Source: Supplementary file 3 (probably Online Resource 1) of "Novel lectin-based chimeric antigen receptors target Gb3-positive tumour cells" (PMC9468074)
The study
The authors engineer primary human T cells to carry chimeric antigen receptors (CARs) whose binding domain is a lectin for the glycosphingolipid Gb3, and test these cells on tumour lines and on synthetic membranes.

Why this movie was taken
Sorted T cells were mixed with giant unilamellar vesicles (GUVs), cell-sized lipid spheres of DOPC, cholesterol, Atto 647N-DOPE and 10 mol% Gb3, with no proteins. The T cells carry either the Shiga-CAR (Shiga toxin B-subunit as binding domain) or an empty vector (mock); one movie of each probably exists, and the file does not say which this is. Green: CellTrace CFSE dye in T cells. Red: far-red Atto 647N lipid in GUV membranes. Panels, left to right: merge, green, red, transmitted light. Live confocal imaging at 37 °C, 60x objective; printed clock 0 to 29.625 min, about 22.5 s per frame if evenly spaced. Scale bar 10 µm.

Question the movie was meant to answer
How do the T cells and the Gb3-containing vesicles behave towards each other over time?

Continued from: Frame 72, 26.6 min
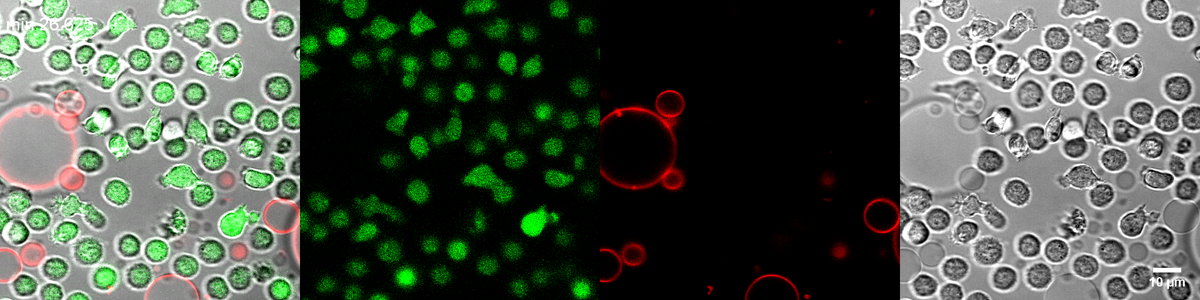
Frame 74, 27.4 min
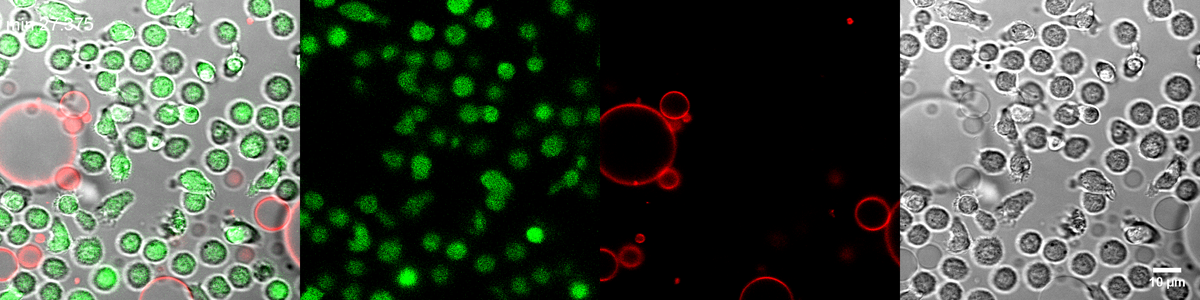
The CFSE-bright T cell reaches toward the Gb3 vesicle it had been extending to, but the encounter does not become an engulfing or spreading one. By 27.0 min its branched process has filled into a broad front that lies almost against the rim; by 27.4 min the cell has contracted into a small, refractile body, probably through actomyosin, overlapping the dim, round T cell that sat beside it. The vesicle moves about 3 µm toward them, but the bright cell's CFSE-filled body now stands about 3 µm short of the rim, so the edge nearest the vesicle is probably the dim neighbour's. The larger vesicle behind appears to shift the same way, so drift or a push is sufficient and pulling need not be invoked. The rim stays round, without a strand or Atto 647N-DOPE enrichment. A thin lipid fragment stays beside the cell for two frames, too briefly to show capture.

The round cell in the open area ruffles, then elongates to about 14 µm by 27.4 min with no vesicle touching it. The ragged cell near the lower satellite rounds up, and the thin cell shortens as the upper satellite shifts about 2 µm away. The T cell beside the largest vesicle is no longer clearly touching: a gap of about 2 µm has opened.

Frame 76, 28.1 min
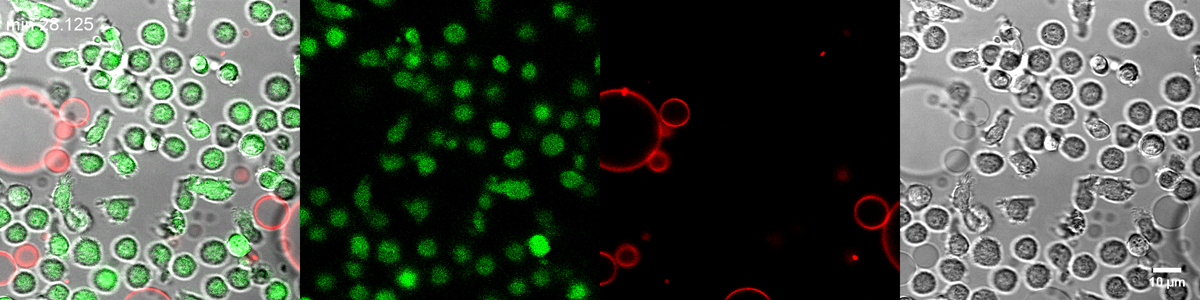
The T cell at the largest vesicle is now plainly released. Between 27.8 and 28.1 min the vesicle drifts about 6 µm away with its lower satellite, while the cell barely moves. No lipid strand or Atto 647N-DOPE enrichment appears across the gap, so the earlier "modest" drift test ends in release.

The CFSE-bright T cell also leaves its vesicle. By 27.8 min it has shifted about 6 µm and become a larger, round body, and a dimmer T cell now sits between the two. This is probably the dim, round neighbour that had lain beside the bright cell until 27.0 min, displaced as the bright cell crossed it. That cell is elongated and ragged by 28.1 min, near a still-round vesicle. A lipid fragment again lies close to the bright cell, not clearly attached.

The cell below the lower satellite re-extends toward it but stops short as the satellite recedes. Away from lipid, the lobed cell stretches to about 17 µm, and an elongated cell compacts into a refractile ball and re-spreads within 45 s, again consistent with reversible actomyosin contraction.

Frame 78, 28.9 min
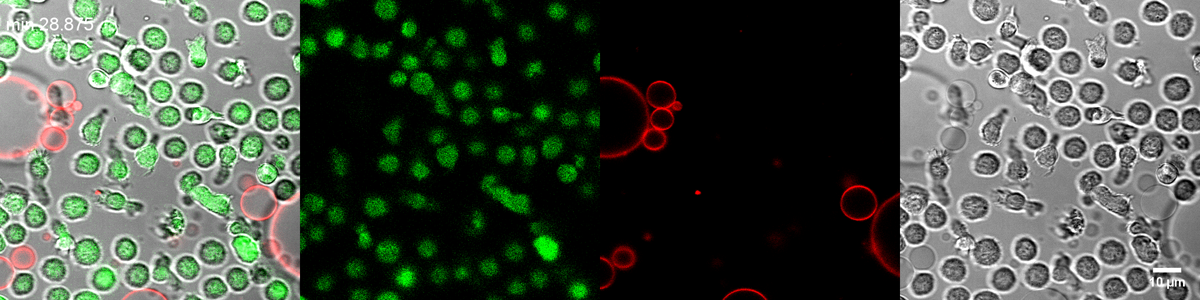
The T cells keep crawling among the vesicles without holding intact lipid. The largest vesicle keeps receding, about 3 µm in each frame interval, with its satellites packed along it. A thin, dim T cell does go with them: it lies beside the upper satellite at 28.1 min, then stretches across the upper and middle satellites by 28.9 min. Their outlines stay round and cross the cell's dark body, so it is probably crawling above or below them, not wrapping or dragging them. The ragged cell below the lower satellite shortens and shifts several micrometres toward the receding vesicle, its frilled front reaching near the rim by 28.9 min. A faint lipid spot on the rim lies close by, in one frame only, so it is not evidence of Gb3 clustering. At the field edge, the larger vesicle returns against the dim T cell in the notch, a contact that drift alone can make.

A better capture candidate is a lipid speck at one tip of an elongated T cell in the open area at 28.5 and 28.9 min. It stays put while the cell body narrows and pulls in, so weak tethering or a speck resting on the substrate would both fit.

The CFSE-bright cell spreads into lobes, then partly compacts, and the fragment near it is gone by 28.9 min. Its dim neighbour stays short, while the lobed cell from the open area extends to about 20 µm, stopping short of a round vesicle, again consistent with cycling actin protrusion.

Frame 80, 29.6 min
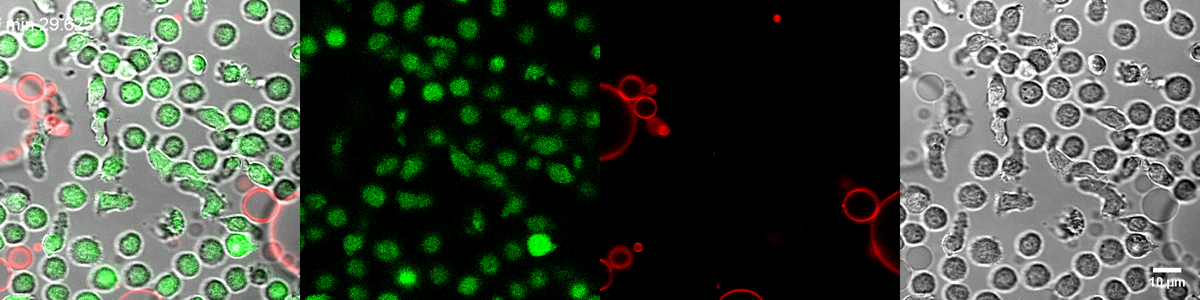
The T cells end the half hour as they spent it, crawling over the substrate and one another without a demonstrated grip on Gb3 membrane. The lipid speck at the tip of an elongated cell is gone by 29.2 min as the cell contracts and re-extends, so that capture candidate fails. A brighter lipid particle persists for two frames near an upper T cell, too briefly to judge.

The largest vesicle recedes about 4–5 µm more. The thin T cell crossing its satellites extends over the middle and lower ones at 29.2 min and emerges at their outer side by 29.6 min. The lower satellite, round at 29.2 min, is then an irregular cluster with one bright, compact spot. The T cell may have torn or squeezed it, or it may have burst or tilted out of the focal plane on its own; one final frame cannot decide, and this is the only candidate for T-cell deformation of an intact vesicle here. The ragged cell below stretches to about 16 µm, its front overlapping the large vesicle's rim, again with no lipid strand.

In the open area, the lobed cell narrows and aligns end to end with elongated neighbours, probably through actin-driven contact guidance. The CFSE-bright cell rounds up.

Repeated contact and release, with at most this one late deformation, fits mock cells better than strong Shiga-CAR binding, but does not identify the sample.

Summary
A CAR with a lectin binding domain could let a T cell grip bare lipid, because the Shiga toxin B-subunit binds several Gb3 molecules at once. Vesicles without proteins offer T cells no ligand for adhesion receptors. In this movie the T cells settled continuously, from about 15 in view at 0 min to a crowded layer by 22.5 min. Many then polarised, crawled and rounded up again within minutes, consistent with cycles of actin protrusion and actomyosin contraction. They did this against the substrate and one another, often far from any vesicle.

Some contacts with intact vesicles lasted minutes, but none proved to be a grip. The largest vesicle pivoted around its first T-cell partner for over 13 min, then left it from 13.9 min. It met another at 22.5 min, was barely touching it at 25.9 min, and was clearly off it by 28.1 min. A T cell wedged between two vesicles at the field edge touched the larger one from 15.0 to 23.6 min, lost it, and met it again at 28.5 min. No lipid strand or lasting Atto 647N-DOPE enrichment appeared. The one possible deformation is the last-frame break-up of a satellite's outline beside a thin T cell. Lipid specks touched T cells only briefly.

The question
The movie answers this partly. The T cells and Gb3 vesicles meet repeatedly but show no stable adhesion, wrapping or uptake of intact vesicles. The best evidence is the gap that opens at 13.9–15.0 min and the contact that forms at 22.5 min, becomes tangential at 25.9 min and is lost by 28.1 min. At the T-cell contacts measured on the largest vesicle, its rim stays within about 0.5 µm of a circle. In the paper's other vesicle movie, one T cell draws or pushes a sharp cone into a vesicle at 12.8–13.5 min, and a T cell then sits in a dent in its rim until 29 min; another vesicle's rim is bent in by 1–2 µm at T cells. That contrast makes this movie probably the mock sample and the other probably Shiga-CAR, but neither file says so, and one movie of each leaves vesicle tension and chance untested. A single focal plane, drifting vesicles, crowding and 22.5 s sampling could hide weak or brief bonds. Replicates with contact lifetimes and dents scored blind are needed.

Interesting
1. Small vesicles stay packed against the largest one, the lower satellite from about 8.3 to 29.2 min, longer than the T-cell contacts. Leftover lipid bridges from vesicle formation, or Gb3 glycan interactions, could hold them. The association is fairly certain; its cause is not. Compare Gb3-free vesicles, and pull pairs apart with optical tweezers.

2. T cells polarise without touching a vesicle, one within a minute of landing (15.7–16.5 min), and some align end to end by 29.6 min. Substrate contact probably triggers polarisation, and neighbours may guide it; I am confident of the first behaviour, less of guidance. Test passivated surfaces, LFA-1 blockade, actin or myosin inhibitors, and lower cell density.

3. A thin T cell crosses the satellite vesicles from about 28.5 to 29.6 min, and the lowest loses its round outline in the last frame. Mechanical tearing or squeezing by the crawling cell is possible, with low confidence, because spontaneous rupture or a focus change would look alike. Z-stacks and a longer recording would distinguish these.

